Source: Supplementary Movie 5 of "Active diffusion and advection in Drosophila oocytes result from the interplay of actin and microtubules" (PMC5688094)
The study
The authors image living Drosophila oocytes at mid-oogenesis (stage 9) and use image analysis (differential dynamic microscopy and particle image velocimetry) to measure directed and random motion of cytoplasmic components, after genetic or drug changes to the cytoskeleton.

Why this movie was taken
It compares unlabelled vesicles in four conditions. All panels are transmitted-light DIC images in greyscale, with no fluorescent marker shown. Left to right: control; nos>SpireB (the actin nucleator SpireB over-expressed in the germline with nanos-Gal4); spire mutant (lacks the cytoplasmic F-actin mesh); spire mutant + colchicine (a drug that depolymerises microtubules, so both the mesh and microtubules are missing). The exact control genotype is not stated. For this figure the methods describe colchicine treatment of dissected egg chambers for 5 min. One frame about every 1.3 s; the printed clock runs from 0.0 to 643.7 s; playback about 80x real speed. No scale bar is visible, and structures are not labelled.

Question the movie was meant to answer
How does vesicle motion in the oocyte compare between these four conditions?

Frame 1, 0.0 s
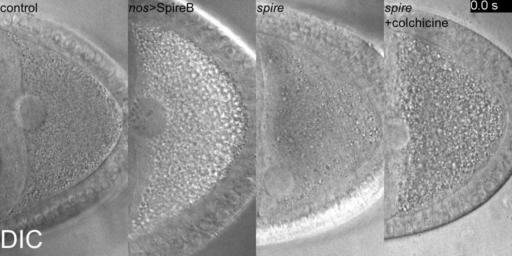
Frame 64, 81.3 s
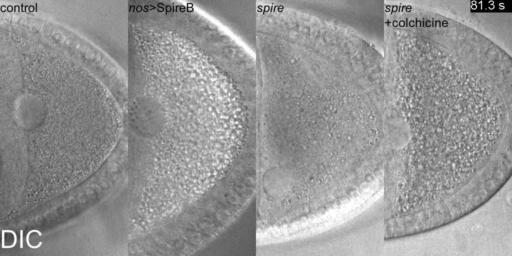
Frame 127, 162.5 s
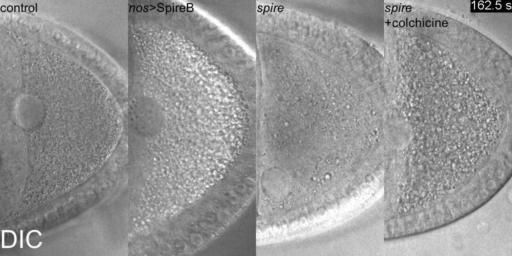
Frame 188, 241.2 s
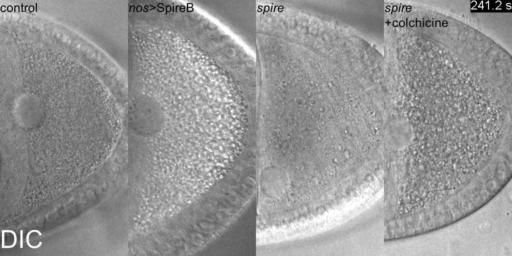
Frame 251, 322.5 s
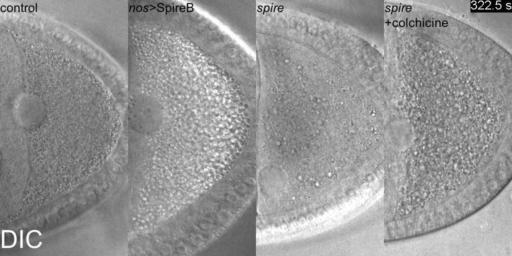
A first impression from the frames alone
A graded vesicle layer survives ten minutes of jostling: coarse vesicles at the cortex, fine ones toward the nucleus. Seen: coarse bright vesicles stay crowded in a belt along the posterior and lateral cortex, grading to finer grains around the nucleus. The gradient persists while individual neighbours change. Known: yolk is taken up at the oocyte surface during mid-oogenesis. Inference: if the coarse bodies are yolk or maturing endosomes, an oocyte without directed flow would keep them near their entry site, so the gradient would record how little the cytoplasm has been mixed. Active jostling might then agitate vesicles locally without dispersing them. Alternatives are size-dependent trapping in excess mesh, cortical tethering, or optical thickness and focus effects near the curved edge.

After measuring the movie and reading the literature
Bolder vesicles stay near an unstirred egg's edge
In the one fly egg cell filmed with excess actin and no cytoplasmic flow, vesicles look bolder at the rear and side edges for the whole eleven-minute movie, but a true size difference is not established, other egg cells show weaker versions, and layering of unstirred egg cytoplasm was already reported.

During vitellogenesis the Drosophila oocyte takes up yolk at its surface, and flow later mixes it. The first reader saw coarse vesicles staying at the cortex of a SpireB-overexpressing oocyte, finer grains toward the nucleus, and suggested this records poor mixing. No label, z-stack, tracer or second SpireB movie is available, so vesicle identity and cause are untested.

What is seen, in 1 of 1 SpireB oocyte, is a contrast layer. DIC contrast falls from 22.7 grey levels at the cortex to 13.6 deep inside, and the same late. The outer/inner ratio is 1.38-1.51 at 10 of 10 times and above 1 in 5 of 5 sectors, also after brightness normalisation.

The size gradient is not established. Outer texture is 7.9% wider (12 of 12 frames, 4 of 5 sectors), but 5.4% after signal-to-noise matching, and regions at equal depth differ by 4-7% in two panels. Blob number is flat and late blob size barely changes, although the measure responds to synthetic size changes.

Several results go against a flow-based reading. Streaming spire has a contrast gradient (1.16-1.41) overlapping control (1.16-1.29), whereas non-streaming spire plus colchicine is almost flat (1.03-1.11). Three of three other DIC movies also peak in contrast at the cortex. Flow neither abolishes the gradient nor does its absence create it at once; mixing history could reconcile this, but that is inference from single cells. Outer vesicles in SpireB and control keep their texture somewhat longer, so tethering is not excluded, though contrast alone could do this.

Persistence is expected. At the published diffusivity vesicles move about 1.3 um per axis in 644 s; erasing a belt about 13 um deep would take many hours (pixel size inferred). Neighbours change, with correlation 0.26 at 240 s, partly through bulk drift of about 4 px.

The paper states that SpireB overexpression stratifies the ooplasm and stops streaming. Fig. 4b shows a posterior layer stronger than control 4a, the Fig. 3 legend links absent flow to uneven vesicles, and Supplementary Fig. 4 shows only F-actin. The nearest opened paper found stratified yolk when Spire-D blocked streaming (PMC2034408); a preprint says unstirred yolk stays cortical (PMC13622435).

Best reading: ordinary cortical yolk enrichment, possibly accentuated without stirring (about 60%), with edge optics the main rival. The layer is real as contrast and largely known; the size claim and the mechanism are not shown.

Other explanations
1. Optical thickness or focus near the curved edge (about 22%; could add). For: contrast is highest at the cortex in most oocytes, including streaming and ATP-depleted ones; no proven size change. Against: survives brightness normalisation; spire+colchicine nearly flat; Fig. 4b shows a sharply bounded layer in another image. Not excluded without z-stacks.
2. Trapping by excess mesh or cortical tethering (about 10%). For: SpireB outer belt keeps its texture longer (0.71 vs 0.57-0.63 at 59 s; 0.53 vs 0.34-0.43 at 119 s), and so does control (0.35 vs 0.16-0.23 at 59 s), so slower cortical motion is possible. Against: outer texture is still lost by 480 s; higher contrast alone raises correlation; the paper found no apparent change in mesh size.
3. Stage or individual variation in yolk loading as sole cause (about 8%). For: the paper notes marked cell-to-cell vesicle-size variability in SpireB. Untestable with n = 1.
Duplicate frames, drift and saturation are excluded as main causes.

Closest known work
PMC2034408 (opened by keyword), nearest: GFP-Spir-D blocks late streaming and oocytes become stratified, yolk at the posterior, clear cytoplasm anterior; also notes more yolk granules near the posterior. Same: Spire excess, no streaming, unmixed yolk. Differs: spire-mutant background, stage 12 after dumping, no size gradient.
PMC13622435 (opened by keyword; 2026 preprint): yolk enters at the cortex and without streaming granules remain segregated there. Same mixing idea; differs in late stage and modelling.
PMC10898735 (opened by keyword): granules enlarge going inward from the membrane; supports cortical origin, but that order is opposite to 'coarse outside'.
PMC13648917 (opened by keyword): Spire and flow background; no stratification passage returned.
PMC5688094: source. Left as new: only a possible size order at stage 9, which is not established here.

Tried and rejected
My first reading, a modest real size gradient of 8-14%, was withdrawn: signal-to-noise matching and a same-depth placebo leave no clear effect. A DoG scale centroid was weak and non-monotonic. The first size script returned nothing; the shorter version carried a synthetic control. A first flow script failed; its replacement recovered a known (0.5, -1.3) px shift as (0.43, -1.14), so speeds are 12-14% low, and control-panel flow is unreliable at low contrast. Reading ten-minute persistence as retention was rejected: diffusion is far too slow to erase the belt.

